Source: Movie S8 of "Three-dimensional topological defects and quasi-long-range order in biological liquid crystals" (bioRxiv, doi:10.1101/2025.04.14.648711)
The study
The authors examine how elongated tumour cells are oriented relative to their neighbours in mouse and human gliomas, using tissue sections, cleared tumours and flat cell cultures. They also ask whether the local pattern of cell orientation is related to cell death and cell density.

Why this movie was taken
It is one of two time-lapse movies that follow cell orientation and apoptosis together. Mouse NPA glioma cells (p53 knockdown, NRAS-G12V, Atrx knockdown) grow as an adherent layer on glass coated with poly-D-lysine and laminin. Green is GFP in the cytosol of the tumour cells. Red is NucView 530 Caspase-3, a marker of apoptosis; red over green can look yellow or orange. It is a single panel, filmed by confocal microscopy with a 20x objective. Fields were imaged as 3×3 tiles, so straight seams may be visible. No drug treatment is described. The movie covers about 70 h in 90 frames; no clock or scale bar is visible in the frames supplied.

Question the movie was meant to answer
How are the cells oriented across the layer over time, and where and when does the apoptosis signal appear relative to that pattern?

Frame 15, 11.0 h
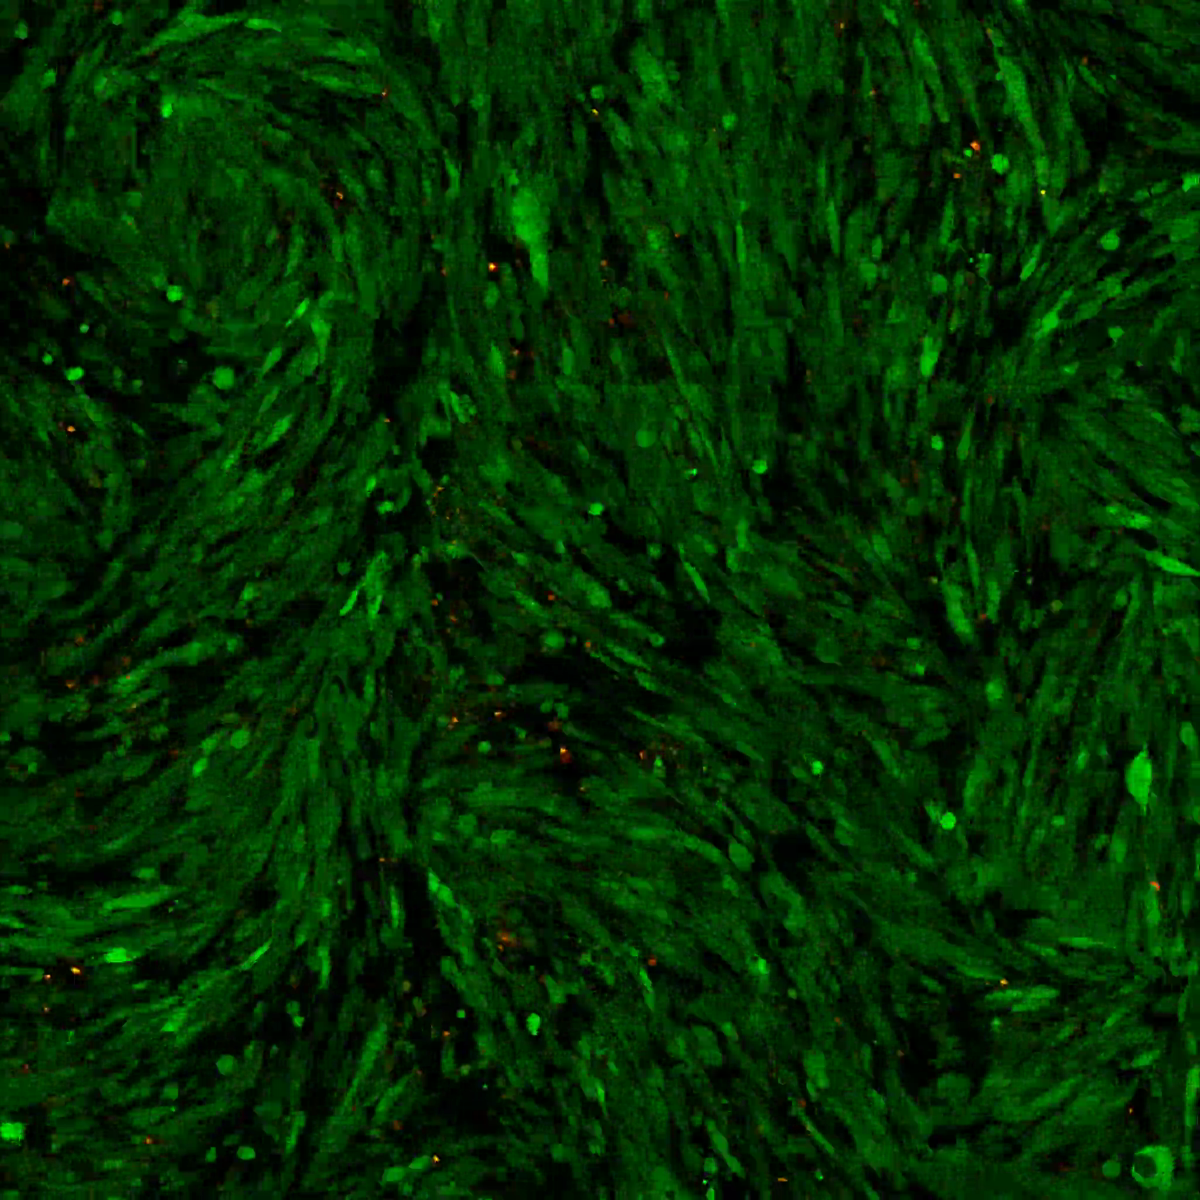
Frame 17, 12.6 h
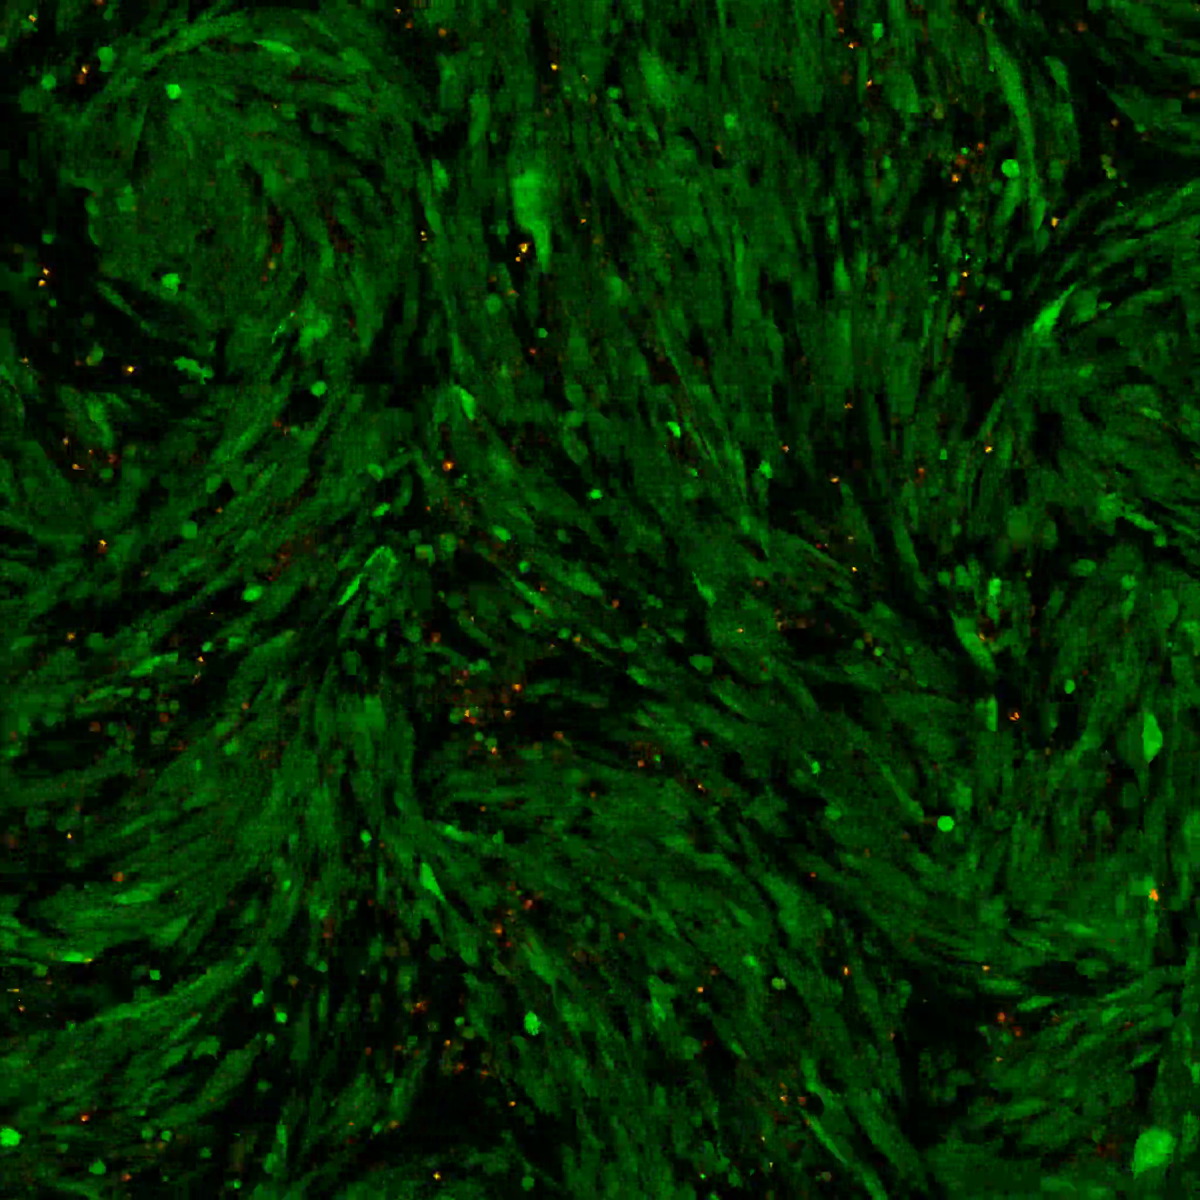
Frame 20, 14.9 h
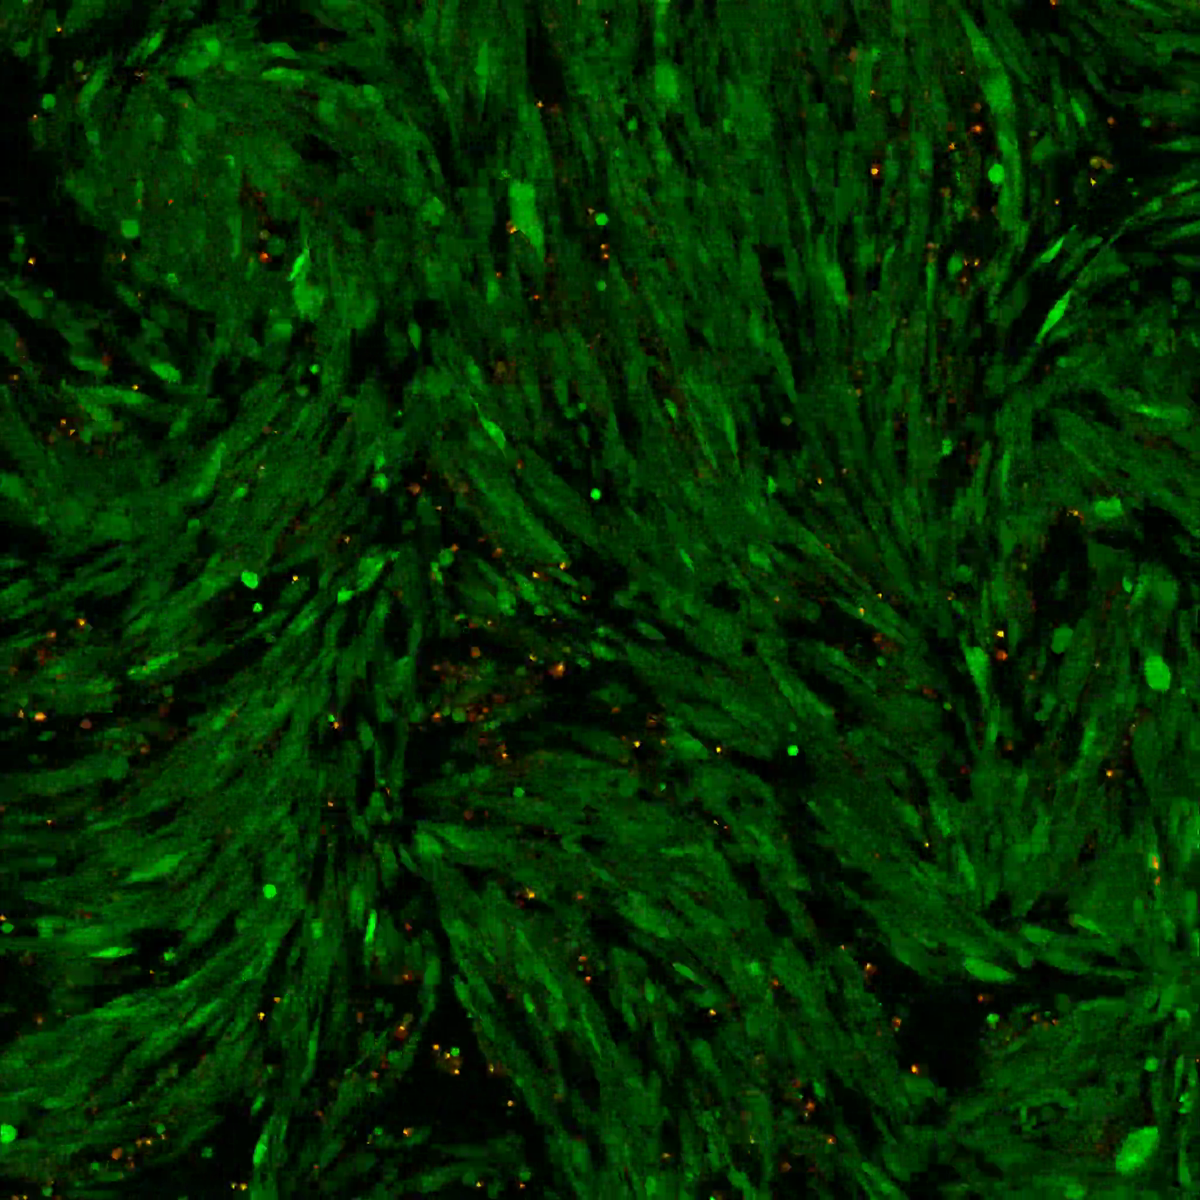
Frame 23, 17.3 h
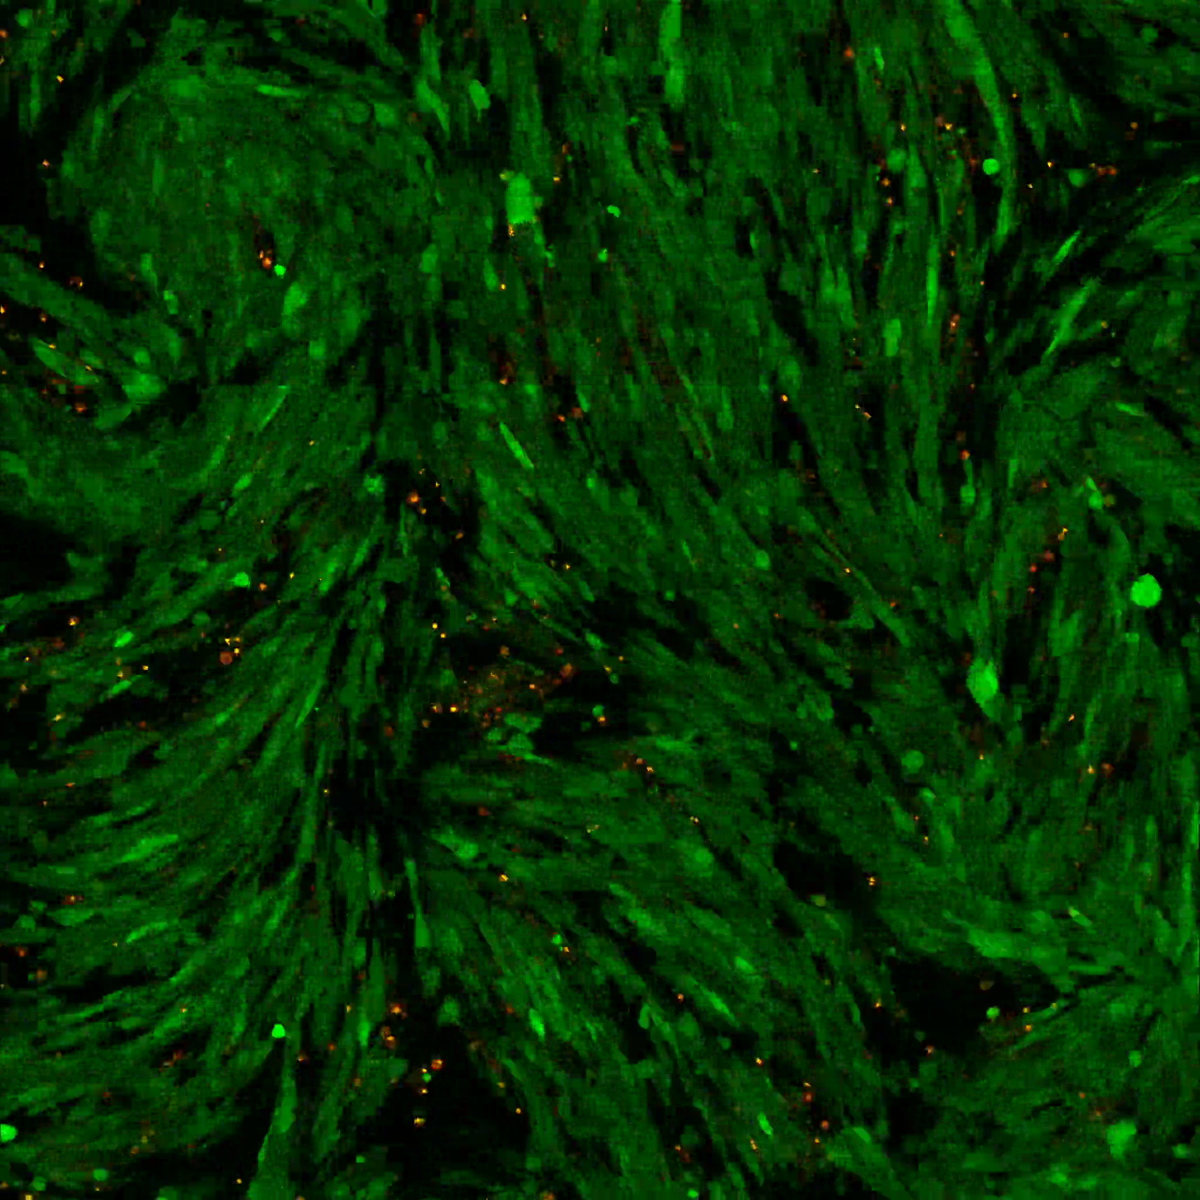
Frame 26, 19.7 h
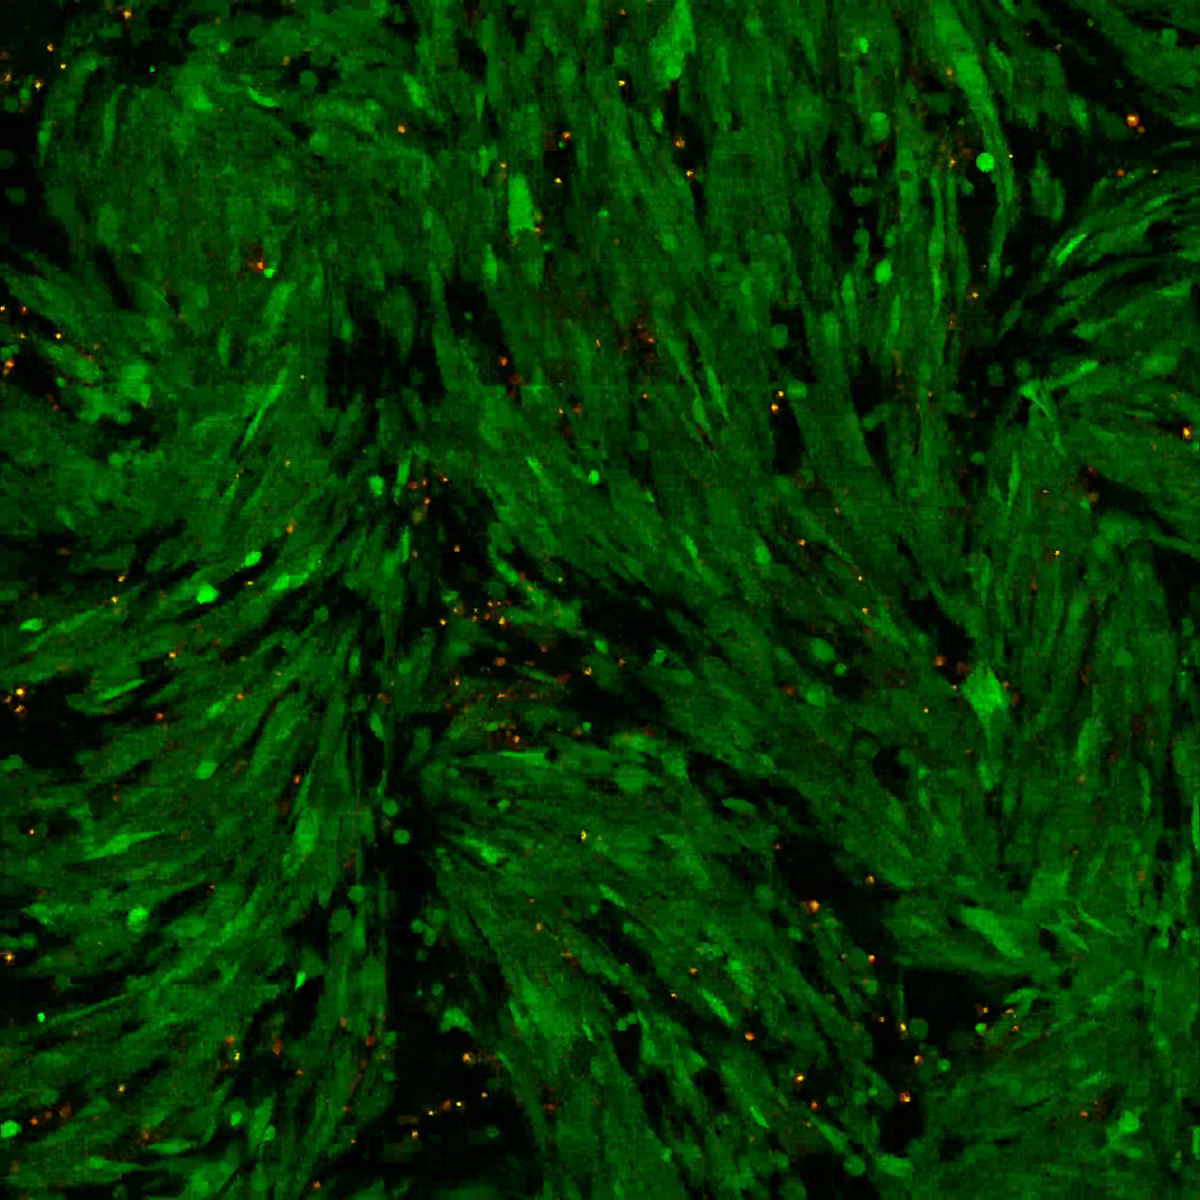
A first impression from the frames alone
Apoptosis signal favours trefoil (-1/2) defects and avoids comet (+1/2) defects, the reverse of the epithelial extrusion pattern. Seen and measured in the notes: from 11 to 37 h NucView is about three times denser around trefoils than away from defects, and about twice as dense as in equally sparse places. Comets are depleted before 24 h, and the companion movie showed the same two trends. Known from other work: in epithelial monolayers extrusion correlates mainly with comets, where compression is expected. Inference: weakly cohesive, spindle-shaped glioma cells may die or shed where outward pull thins the layer, not where it is compressed. Lingering debris in gaps and the small number of defects followed remain serious alternatives.

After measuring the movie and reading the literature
Death marker gathers at trefoil points, spares comets
In flat layers of glioma cells, the red cell-death marker was above background at 13 of 14 places where three cell streams meet and below it at all 16 comet-shaped bends; the source paper already plots this, and these two movies cannot settle whether more cells die at the meeting points or dead cells are just easier to see in the gaps there.

When elongated cells pack side by side, their alignment breaks at two kinds of point: comets, where a stream bends round, and trefoils, where three streams meet. The first reader proposed that caspase signal favours trefoils and avoids comets in these glioma cultures. The pattern is real, and it is the source paper's own result. The test needed for the causal claim, first caspase signal per living cell, cannot be run on these movies: there is no nuclear label and frames are 46 min apart.

I located defects automatically, followed each through time and compared the red around it with defect-free areas. Thresholded red was above background at 13 of 14 trefoils and at 0 of 16 comets, over the two caspase movies. From 11 to 37 h the averages are 2.45 (S8) and 1.60 (S7) at trefoils, 0.34 and 0.24 at comets. Matching for empty space leaves 2.26 and 1.43 at trefoils. Moved or swapped defect maps rarely reproduce this. It fades after 37 h in S8, and unthresholded red shows no clear trefoil excess.

The meaning is less clear. Trefoil sites tend to be thin before bright red appears and several open into large gaps. Away from defects, too, spots are brighter where there is more gap. The trefoil excess is larger in intensity than in number of spots (1.41 and 1.29), and counting all new spots gives 1.07 and 1.22. These results point to visibility in gaps as a large part of the contrast. Others point the other way: trefoil spots stay slightly brighter after gap matching, and bright new spots in GFP-positive, gap-matched tissue are 1.5 to 1.9 times commoner, on 24 and 36 events. A stricter count has too few events and even reverses at S7 comets. I first thought dead remnants stay longer at trefoils; after correction for crowding this holds in S8 but not S7. They are lost sooner at comets, though weakly so for bright spots. The proposed refutation test is therefore undecided, and outward pull as a cause is untested.

The paper reports about 30% more apoptosis at trefoils and 33% less at comet heads, in Fig. 4B,D, from thresholded standing signal and these same movies. I found no separation of new deaths from old debris in what I read. In epithelia, extrusion favours comets but also correlates more weakly with trefoils, so the contrast is one of ranking. Thinning at negative defects is known in other layers.

The finding is ordinary for this paper. What remains is a caution about what the measure means.

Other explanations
1. More cells truly die at trefoils, fewer at comets (first reader), about 35%. For: bright new spots 1.5-1.9x at trefoils after gap matching, both movies; injected uniform events returned about 1 at comets and a planted two-fold excess returned about 2. Against: all new spots near background at trefoils; the earlier uncorrected live-tissue count was below background (0.63, 0.74), though it is biased low by crowding; with 25 px isolation only 3 trefoil events per movie remain (1.06 and 1.30, wide intervals), and S7 comets were then above background, 2.05x (1.20-2.95, 14 events), opposite to the claim. Not settled.

2. Dead material is carried or lost: swept from comets, held at trefoils, about 10%. For: persistence lower at comets. Against: no higher persistence at S7 trefoils; no readable flow divergence; bright-only result weak.

3. Confocal depth: red above a thick layer is out of focus. Part of the best explanation and not separable from true gap debris here, as there is one plane. Against as sole cause: comets are not consistently greener (0.5-1.2x).

4. Gap area alone: rejected as a full account. 5. Chance, drift, seams: unlikely, but defects in one field are not fully independent and only two fields were available.

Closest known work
PMC12247727, the source preprint (opened by DOI): the nearest; same cells, movies and finding. What is left as new is only method: gap matching, per-defect counts, brightness against gap, and persistence.

PMC10112887 (opened): extrusion model; states that in epithelia extrusion correlates strongly with a subset of +1/2 defects and more weakly with -1/2 (Saw et al. 2017, not opened). Same: cell removal linked to defects. Differs: cohesive epithelium, other favoured defect. So the ranking is reversed, but -1/2 defects there are not free of extrusion.

PMC10372565 (opened): spindle-shaped fibroblasts, low density at -1 and high at +1 defects. Same: thinning at negative defects. Differs: imposed integer defects, no caspase signal.

PMC11754464 (opened): bacterial layers, -1/2 defects favour holes. Differs: no death.

PMC13469578 (opened): modelled holes near pairs of +1/2 defects. Differs: defect type and mechanism.

All ten searches were used; none returned another paper on apoptosis at trefoils of spindle-shaped tumour cells. The search covers only open papers' titles and abstracts.

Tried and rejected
Drift and repeated frames: none. Chance overlap: rejected. Gap area as full cause: rejected. First onset count (trefoils 0.84 and 1.00; comets 0.81 and 1.20) is biased by crowding, so it was redone per available area. Requiring brightness plus persistence gave trefoils 1.93 (0.74-3.39) and 1.87 (1.46-2.25), but persistence differs by site, so a check dropped it. 25 px isolation: too few events. Debris retention at trefoils: held in my first draft, withdrawn after chance correction, as S7 shows none. Flow divergence and single-cell conversions by eye: not readable.

